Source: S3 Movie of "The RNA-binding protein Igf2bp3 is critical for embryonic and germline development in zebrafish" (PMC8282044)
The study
The authors make zebrafish lines with lesions in igf2bp3 and examine early embryos and the germline, including the primordial germ cells (PGCs), the precursors of the gametes, which migrate to the site of the future gonads.

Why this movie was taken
It is the mutant counterpart of a wild-type movie at the same stage. The embryo is a maternal-zygotic igf2bp3 la659Tg mutant (retroviral insertion in intron 1; mother and embryo both mutant), at bud stage, about 10 hours post-fertilisation. PGCs are labelled by an injected GFP-nos1 3'UTR reporter RNA, shown in grey. Single panel, spinning disk confocal. According to the methods, migration movies are maximum projections of z-stacks with 1 µm steps, 20X objective, one frame per minute for 60 min, at 28.5°C. The red dashed line at left is labelled as the midline. Coloured numbered circles and lines (1 to 6) appear to be tracks of individual cells, made with MTrackJ. No scale bar or clock is visible in the frames supplied.

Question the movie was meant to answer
How many labelled PGCs are there, where are they, and how do they move relative to the midline and to each other in this mutant?

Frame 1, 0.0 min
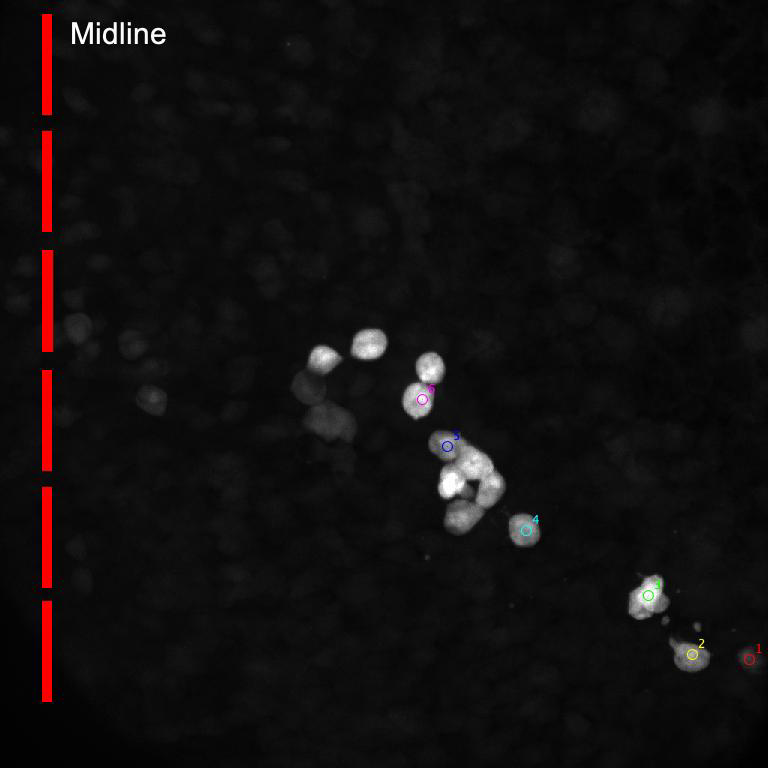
The embryo's primordial germ cells (PGCs) are heading for the future gonad. In zebrafish they inherit maternal germ plasm, become motile during gastrulation, and crawl between somatic cells using pressure-driven blebs. Cxcr4b on their surface reads Cxcl12a secreted by somatic tissue, gathering them into bilateral clusters beside the midline. The injected GFP-nos1 3'UTR RNA marks them because miR-430 represses and clears it in somatic cells, while germ-cell factors such as Dnd protect it. This embryo and its mother both carry the igf2bp3 lesion, so maternal supply of this RNA-binding protein should be reduced or absent. The movie tests whether the remaining PGCs still migrate and gather.

At bud stage, roughly 15 PGCs are resolvable on this side of the midline; overlap in the projection makes the count approximate. They form a broken chain rather than one compact group: a ring-like cluster including cell 5, a looser group nearer the midline, and stragglers 1 to 4 trailing laterally. Cell 2 has a short protrusion pointing toward the others and cell 3 looks lobed, suggesting motility or, for cell 3, several touching cells. Most others are rounded. The dim cells may be deeper PGCs, PGCs with less reporter, or somatic cells retaining some GFP.

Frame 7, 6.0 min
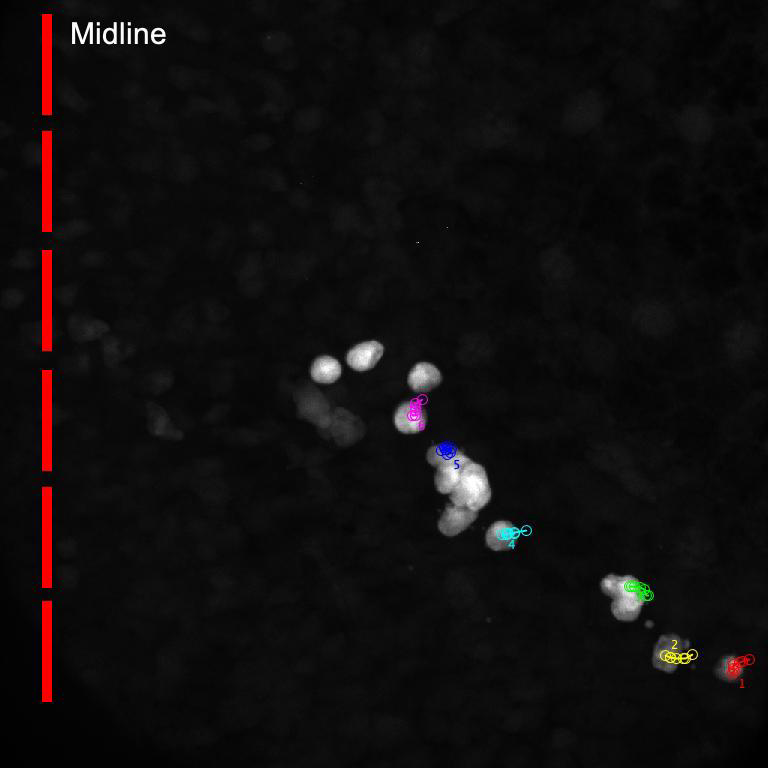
The lateral PGCs are moving toward the midline while the medial ones hold back, so the two ends of the chain behave differently in the same tissue stream. Stragglers 1 to 4 each advance by about half to nearly one cell diameter, cells 2 and 4 furthest, against roughly half a diameter for the faint tissue around them. Cell 5 jitters in place at the cluster edge and the two most medial bright PGCs gain nothing, although faint tissue around them streams about 0.6 diameter midlineward. They are probably held by neighbours or crawling against the flow, unless they sit in a slower layer, as the equally stationary dim cells beside them allow. Cell 6 moves mainly parallel to the midline, toward cell 5.

The ring-like cluster tightens and its central gap closes by about 3 min, probably because neighbours press together, though a cell shifting in depth would look similar in projection. Cell 3 pushes out a lobe toward the midline that persists and enlarges, which fits either bleb-driven crawling or a second cell separating. Cell 2 has lost its narrow protrusion.

A small labelled fragment between cells 2 and 3 shifts about half a diameter midlineward, like the tissue, so convergence probably carries much of the stragglers' travel and any guided crawling adds to it.

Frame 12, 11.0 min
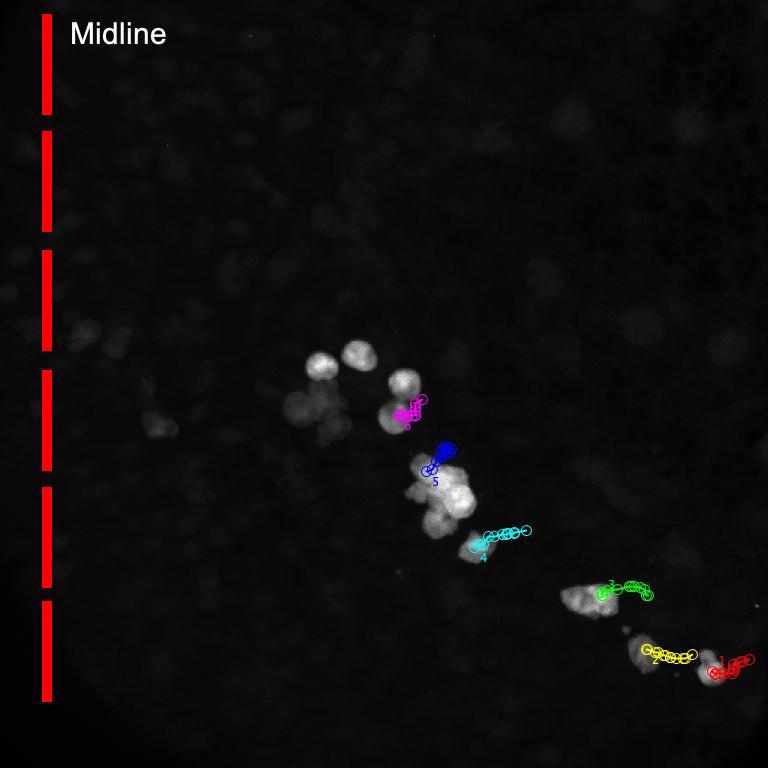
The PGC chain shortens toward the midline because its lateral cells keep up with or outrun the tissue while its most medial cells lag behind it. Cells 1 to 4 advance about 0.6 to 0.9 diameter, whereas the two bright PGCs nearest the midline gain a third of a diameter or less. Convergence alone does not explain this contrast: faint tissue moves about half a diameter both laterally and beside the medial PGCs. The medial cells are therefore probably held back or lie in a slower layer, and some lateral cells probably crawl.

The labelled fragment between cells 2 and 3 advances about three-quarters of a diameter, as does the tracked rear part of cell 3's object, but the leading part of that object gains about 1.3, the clearest hint of active crawling here.

Cell 6 turns from moving parallel to the midline to moving toward it, and its neighbour closes in until they touch. Cell 5 leaves its jitter at about 8 min and shifts obliquely midlineward with its cluster. Small lobes appear on the cluster's midline-facing edge, possibly blebs, though the membrane is not resolved.

The object at track 3 stretches toward the midline and now shows several rounded parts, favouring touching PGCs over one lobed cell. The dim cells medially rearrange but gain little ground.

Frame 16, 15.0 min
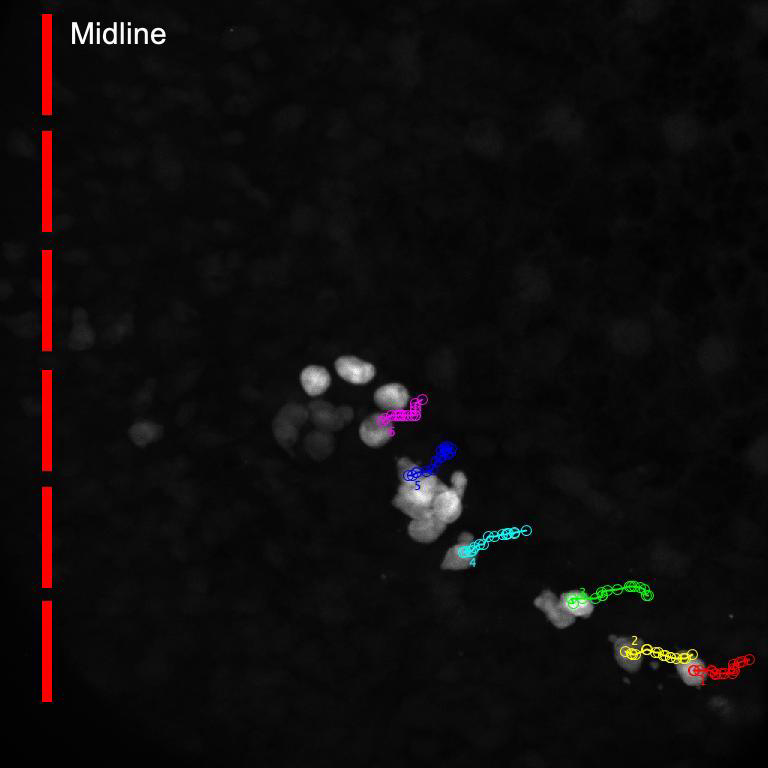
The mutant PGCs are still protruding and crawling while surrounding tissue carries much of the chain. The fragment near cell 4 and the faint tissue shift about half a cell diameter midlineward, close to cells 1 and 5; cell 2 gains about 0.7 and cell 4 only a third. Cell 3's track goes furthest, just over a diameter, about twice the tissue, as its object splits by a deepening notch into a bright rear part and a dimmer, lobed front; this supports touching PGCs.

The two bright medial PGCs and cell 6's pair also shift about 0.3 to 0.4 diameter along the midline. Neighbouring tissue moves less in that direction, about 0.1 to 0.2, so part of this shared shift is probably their own movement rather than tissue flow or embryo drift.

On its lateral side, the cluster sends out a small spike at 13 min that becomes a rounded knob on a neck by 15 min. This is bleb-like, but points away from the midline, so protrusive activity is not all directed there. Cell 4 tapers midlineward and gains a small lobe behind. The dim medial cells spread into separate rounded bodies.

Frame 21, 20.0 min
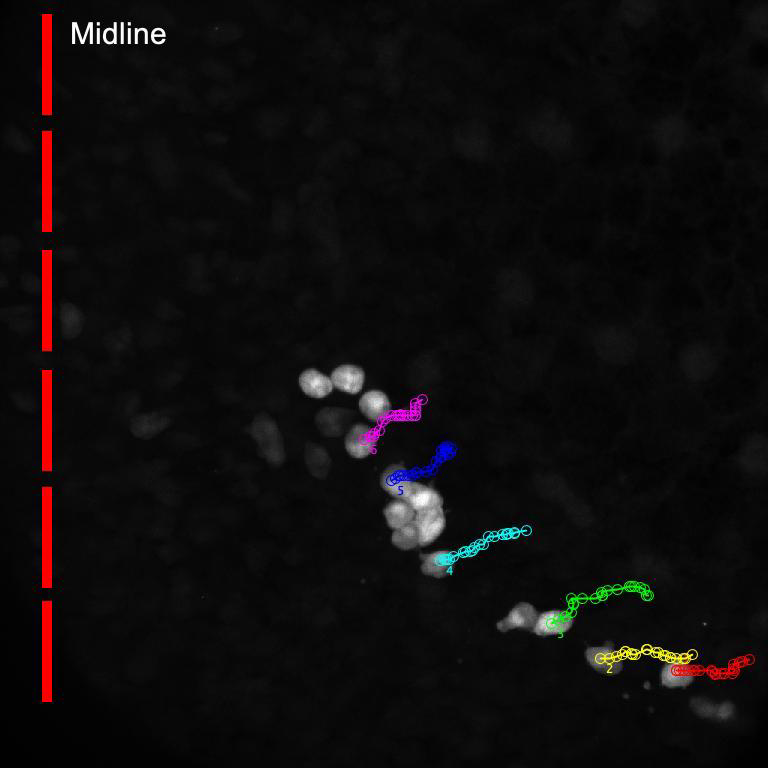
The mutant PGCs draw closer together as the lateral cells keep gaining on the most medial ones. Cells 1 to 5 advance about half to nearly a full diameter toward the midline, cell 2 most, while the two bright medial PGCs gain little, and the gap between them closes. The speck beside cell 4 and the faint tissue travel about half to two-thirds of a diameter, again suggesting that tissue convergence carries much of the chain. The medial PGCs lie in tissue that is moving just as fast, so they are still lagging behind it.

The front cell at track 3 adds crawling. It moves about one diameter, tapering to a small midline-facing knob, and a narrow waist now joins it to the brighter cell, making two PGCs much likelier than one.

The cluster's lateral knob shortens and is absorbed by about 19 min. Lasting several minutes on the trailing side, it was more likely a retracting tail than a single bleb. Cluster cells now show clearer boundaries, suggesting rearrangement.

The dim medial cells disperse and one elongates, unlike the bright PGCs, so they may be somatic or at another depth.

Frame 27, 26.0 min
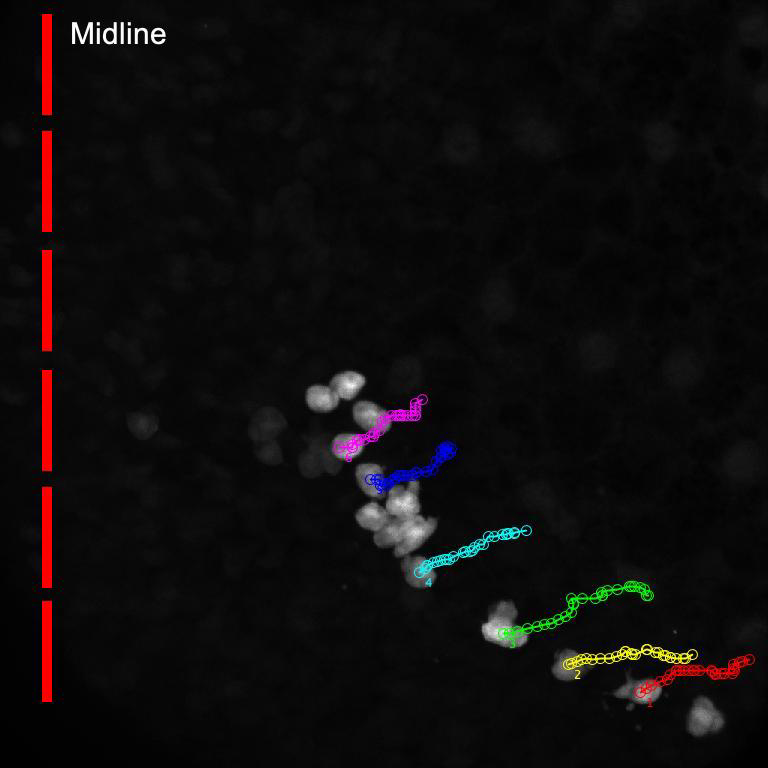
The cluster loosens into separately shaped PGCs while the whole chain keeps converging. Cell 5 detaches from its neighbours, gaps open, and rounded cells turn angular. One cluster cell puts out lateral lobes from about 22 min, later replaced by a projection along the midline axis. These changing shapes suggest that the mutant PGCs are actively probing, without a shared direction.

The lateral PGCs now clearly outrun the tissue. The speck near cell 4 matches that cell's shift and the surrounding tissue, about two-thirds of a diameter, but cell 2 gains just over one diameter, cell 1 about 1.2 and cell 3 about one and a half. Cell 3 catches the slowing PGC ahead, and the stretched pair becomes compact and overlapping. Cell 1 speeds up as it turns irregular and sends thin projections midlineward, so its protrusions and its gain over the tissue point the same way, although adjoining fragments may contribute to the outline. Those fragments fall behind it at roughly tissue speed.

The two most medial PGCs move mainly along the midline, so the chain shortens further. A dim body behind cell 1 becomes a bright, lobed cell, probably a PGC rising into the imaged volume rather than a new one, so the visible count depends partly on depth.

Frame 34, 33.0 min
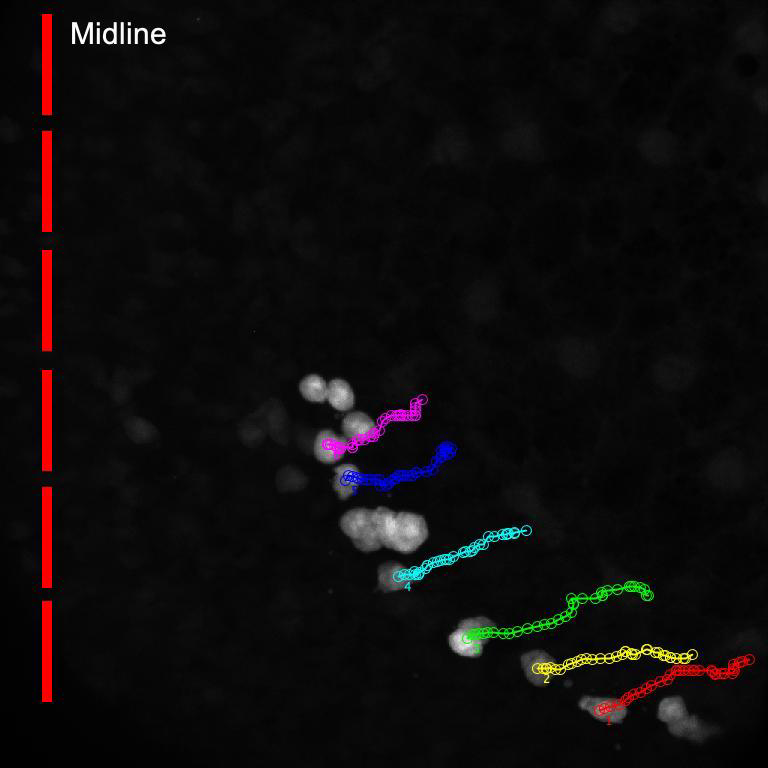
The mutant PGCs regroup: the loosened cluster re-compacts, so its earlier loosening was transient remodelling rather than dispersal. Gaps close by about 30 min, the projection along the midline axis disappears, and the cells form a tight row running toward the midline. Cell contact or shared attraction could do this, although overlap in depth would also smooth the outline. Cell 5 stays apart and joins cell 6.

The lateral PGCs advance fastest because they add their own movement to a nearly uniform tissue flow. Faint tissue shifts about 0.65 diameter midlineward near lateral and medial PGCs alike, whereas cell 1 gains nearly one and a half diameters, cell 3 about 1.2, cell 2 about one and cell 6 a third to a half. Crawling is therefore likely in cells 1 to 3, and cell 6 lags the tissue.

Cell 1 extends a broad midlineward front, while cell 4 puts out a lateral lobe near 30 min and withdraws it. The pair at track 3 now overlaps as one rounded body. The two most medial PGCs pivot around each other with little net travel, suggesting that they are still motile.

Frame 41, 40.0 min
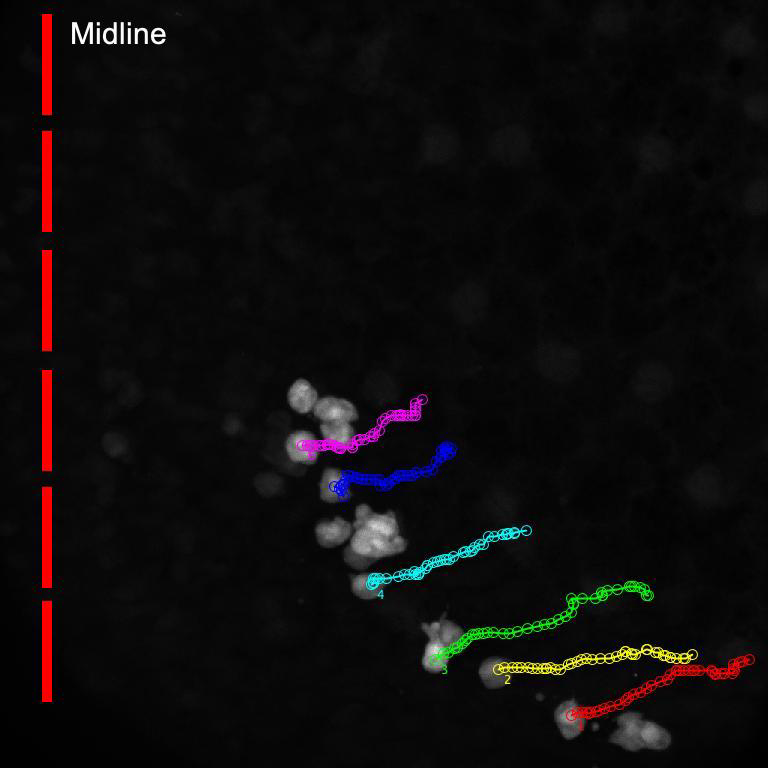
The mutant PGCs keep exchanging neighbours while the chain moves midlineward, so the compaction at 33 min was temporary. The cluster's most medial cell tapers, then separates as a rounded cell by 38 min, while those left behind bunch up and put out several rounded, bleb-like lobes, mostly away from the midline. The pair at track 3 also comes apart, confirming two overlapping PGCs. From 38 min stubby lobes form where the two meet, and by 40 min the dimmer partner extends a thin spike along the midline axis, more like a filopodium or retraction fibre than a bleb. Cell 2 stretches to a point toward the midline at 37 to 38 min, then rounds up again.

Nearby faint tissue shifts about two-thirds of a diameter midlineward, so tissue transport could explain most of the travel of cells 4 and 6. Cells 1, 2 and 3 exceed it, cell 2 by about twofold. Cell 5 gains less than half a diameter, lagging the tissue, so it is probably being held back or crawling against the flow.

Cell 1 withdraws its broad front and rounds up. The two most medial PGCs part, and one joins cell 6's neighbour, suggesting weak, changeable contacts.

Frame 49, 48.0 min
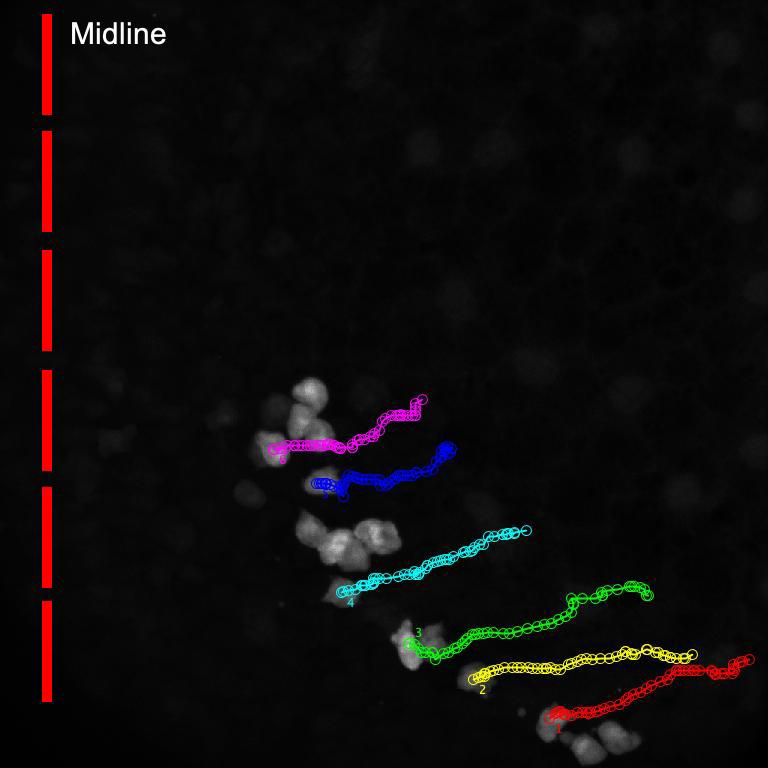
The medial PGCs now add their own movement to the tissue flow, as the lateral ones did earlier. Faint tissue shifts about half to two-thirds of a diameter midlineward beside all the tracked PGCs and slows only within about three diameters of the midline, as convergence would predict and whole-embryo drift would not. Cells 4 and 6 each gain nearly a diameter, so they are probably crawling. Cell 1 gains about 0.7, now little more than the tissue around it, and the chain from cell 6 to cell 1 stops shortening. Cell 5 no longer lags and elongates toward the midline.

The cluster opens at 45 to 47 min: its lateral cell lags while the others rejoin the detached medial cell, so some earlier "blebs" may have been overlapping cell bodies. At track 3, the brighter cell's stubby lobes grow into a blunt protrusion on a neck by 43 min.

Behind cell 1, the body I called one lobed PGC separates into two by 44 min, more likely touching cells than a division. Both outpace the tissue. The most medial PGCs touch again, so contacts remain changeable.

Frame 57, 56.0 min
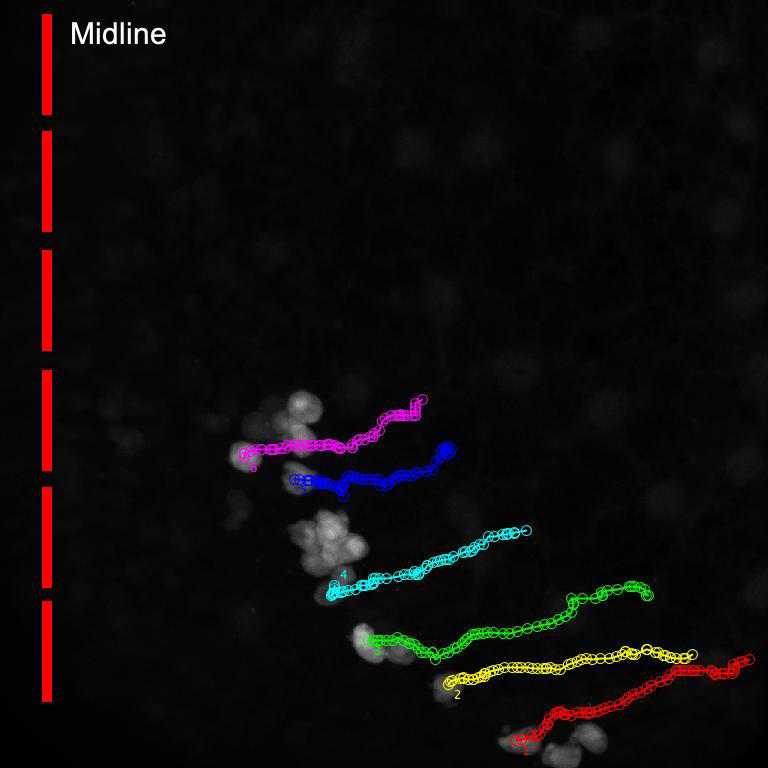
Active crawling by individual PGCs is visible over the tissue flow. Cell 6 gains nearly one diameter and pulls clear ahead of the other bright PGCs, about twice the half-diameter shift of the tissue around it and more than a nearby dim cell, so it is probably self-propelled. At track 3, the brighter cell travels over one diameter, against about half for the tissue. Its irregular, spiky front becomes a tapered midlineward lobe by 51 to 53 min, then rounds up as its dimmer partner trails. Cell 1 also gains over a diameter as it flattens behind a pointed midlineward front, so its protrusion and its travel agree.

The cluster re-compacts because its lagging lateral cell catches up while the medial edge scarcely advances, again showing that its looseness is reversible. Cell 4 slows to a quarter to a third of a diameter, now behind the tissue. From 54 min a dim body bridges it to the cluster, either a protrusion or a second, previously hidden cell. Cell 5 forms transient trailing knobs around 51 to 53 min, so it too is still changing shape as it advances.

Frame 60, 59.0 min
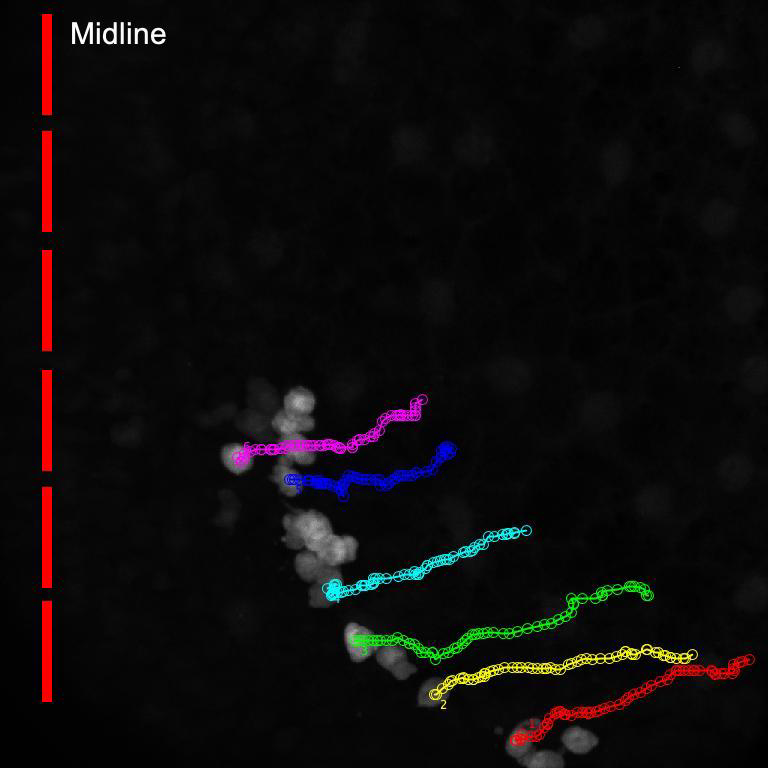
The mutant PGCs finish the hour migrating and changing contacts, without condensing into one compact group. Cluster cells slide into an oblique, stepped arrangement by 59 min as clefts open and thin spikes appear on its medial edge, further evidence of reversible packing. The dim body beside cell 4 now looks rounded, favouring a second PGC over a protrusion, and it joins cell 4 to the cluster.

At track 3, the trailing partner stretches laterally and separates from the brighter cell, probably dragging a tail. Cell 1 withdraws its pointed front and becomes lobed with little net travel. Faint tissue shifts about a quarter diameter; cells 2 and 3 gain nearly half, suggesting added crawling, whereas cells 5 and 6 gain no more than about a third.

Overall, tracked cells travelled about five to ten diameters midlineward, cells 2 and 3 furthest, while the tissue along their paths moved about five to five and a half. The chain ends running more nearly along the midline. PGC motility and midlineward movement thus persist in this embryo, with the lateral cells contributing most of their own.

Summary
Zebrafish PGCs reach the gonad region by bleb-driven crawling guided by Cxcl12a (PMC8260996), while convergence of the surrounding somatic tissue can also carry them toward the midline. In this maternal-zygotic igf2bp3 mutant, both kinds of movement probably operate, although guidance was not tested. At 0 min, the PGCs form a broken oblique chain with cells 1 to 4 trailing laterally. Faint tissue streams midlineward at about 0.1 cell diameter per minute, slowing later to about 0.07, at much the same speed beside lateral and medial PGCs and slower only near the midline. For the first 11 min the most medial PGCs lag this flow, so the lateral ones gain on them; from about 20 to 40 min cells 1 to 3 clearly outrun it. The object at track 3 splits, stretches and re-forms, and by 40 min proves to be two cells. The cluster including cell 5 loosens at 26 min, compacts at 33 min, reopens by 48 min and ends stepped, so its contacts are reversible. From 40 to 56 min, cell 6 also outpaces the tissue. By 59 min, the PGCs line up more nearly parallel to the midline but have not formed one compact group.

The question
The movie answers partly. About 13 to 15 bright PGCs are resolvable at 0 min and roughly 16 to 18 at 59 min; the rise probably reflects entry at the edge, changing depth and separation of overlapping cells, and no division is clearly seen. All lie on one side of the midline. All six tracked PGCs move toward it: cell 5 travels about five cell diameters, cell 6 six, cell 4 six and a half, cell 1 seven and a half, cell 2 eight and a half and cell 3 nearly ten. Cells 2 and 3 close on cell 6, by about two and nearly three diameters, whereas cells 1 and 4 end almost as far from it as they began. The 0, 26 and 59 min frames show this best. In the wild-type companion movie, roughly 30 PGCs are visible on one side, the tracked lateral cells travel about six to eight diameters, and a medial group rounds up into one compact cluster. This mutant embryo thus shows fewer and less clustered PGCs but no obvious loss of midlineward speed; one embryo each, with different starting positions, cannot establish a defect.

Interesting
First, cells 2 and 3 outrun the tissue. Faint tissue along their paths moves about five diameters, against eight and a half and nearly ten, and cell 1 exceeds it by nearly three, which suggests crawling added to convergence. Cell 5, by contrast, gains no more than the tissue. I am fairly sure of the difference, less of its cause, because the projection mixes depths and layers may flow at different speeds. Labelling somatic nuclei and subtracting flow at the same depth, with and without Cxcl12a, would test it.

Second, PGC contacts repeatedly break and re-form, at 26, 33 and 48 min. Weak adhesion or crowding around a shared attractant could do this. I am fairly sure of the remodelling but unsure of its cause. Membrane-labelled 3D imaging with E-cadherin perturbation, in mutant and wild type, would help.

Third, dim cells start medial to most bright PGCs, but cell 6 passes some and draws nearly level with others by 59 min. Early on these dim cells lag the tissue just as the medial PGCs do. They could be somatic cells retaining reporter, deeper cells, or PGCs stabilising less of it. My confidence in any identity is low; Vasa staining and depth-resolved tracking could decide.

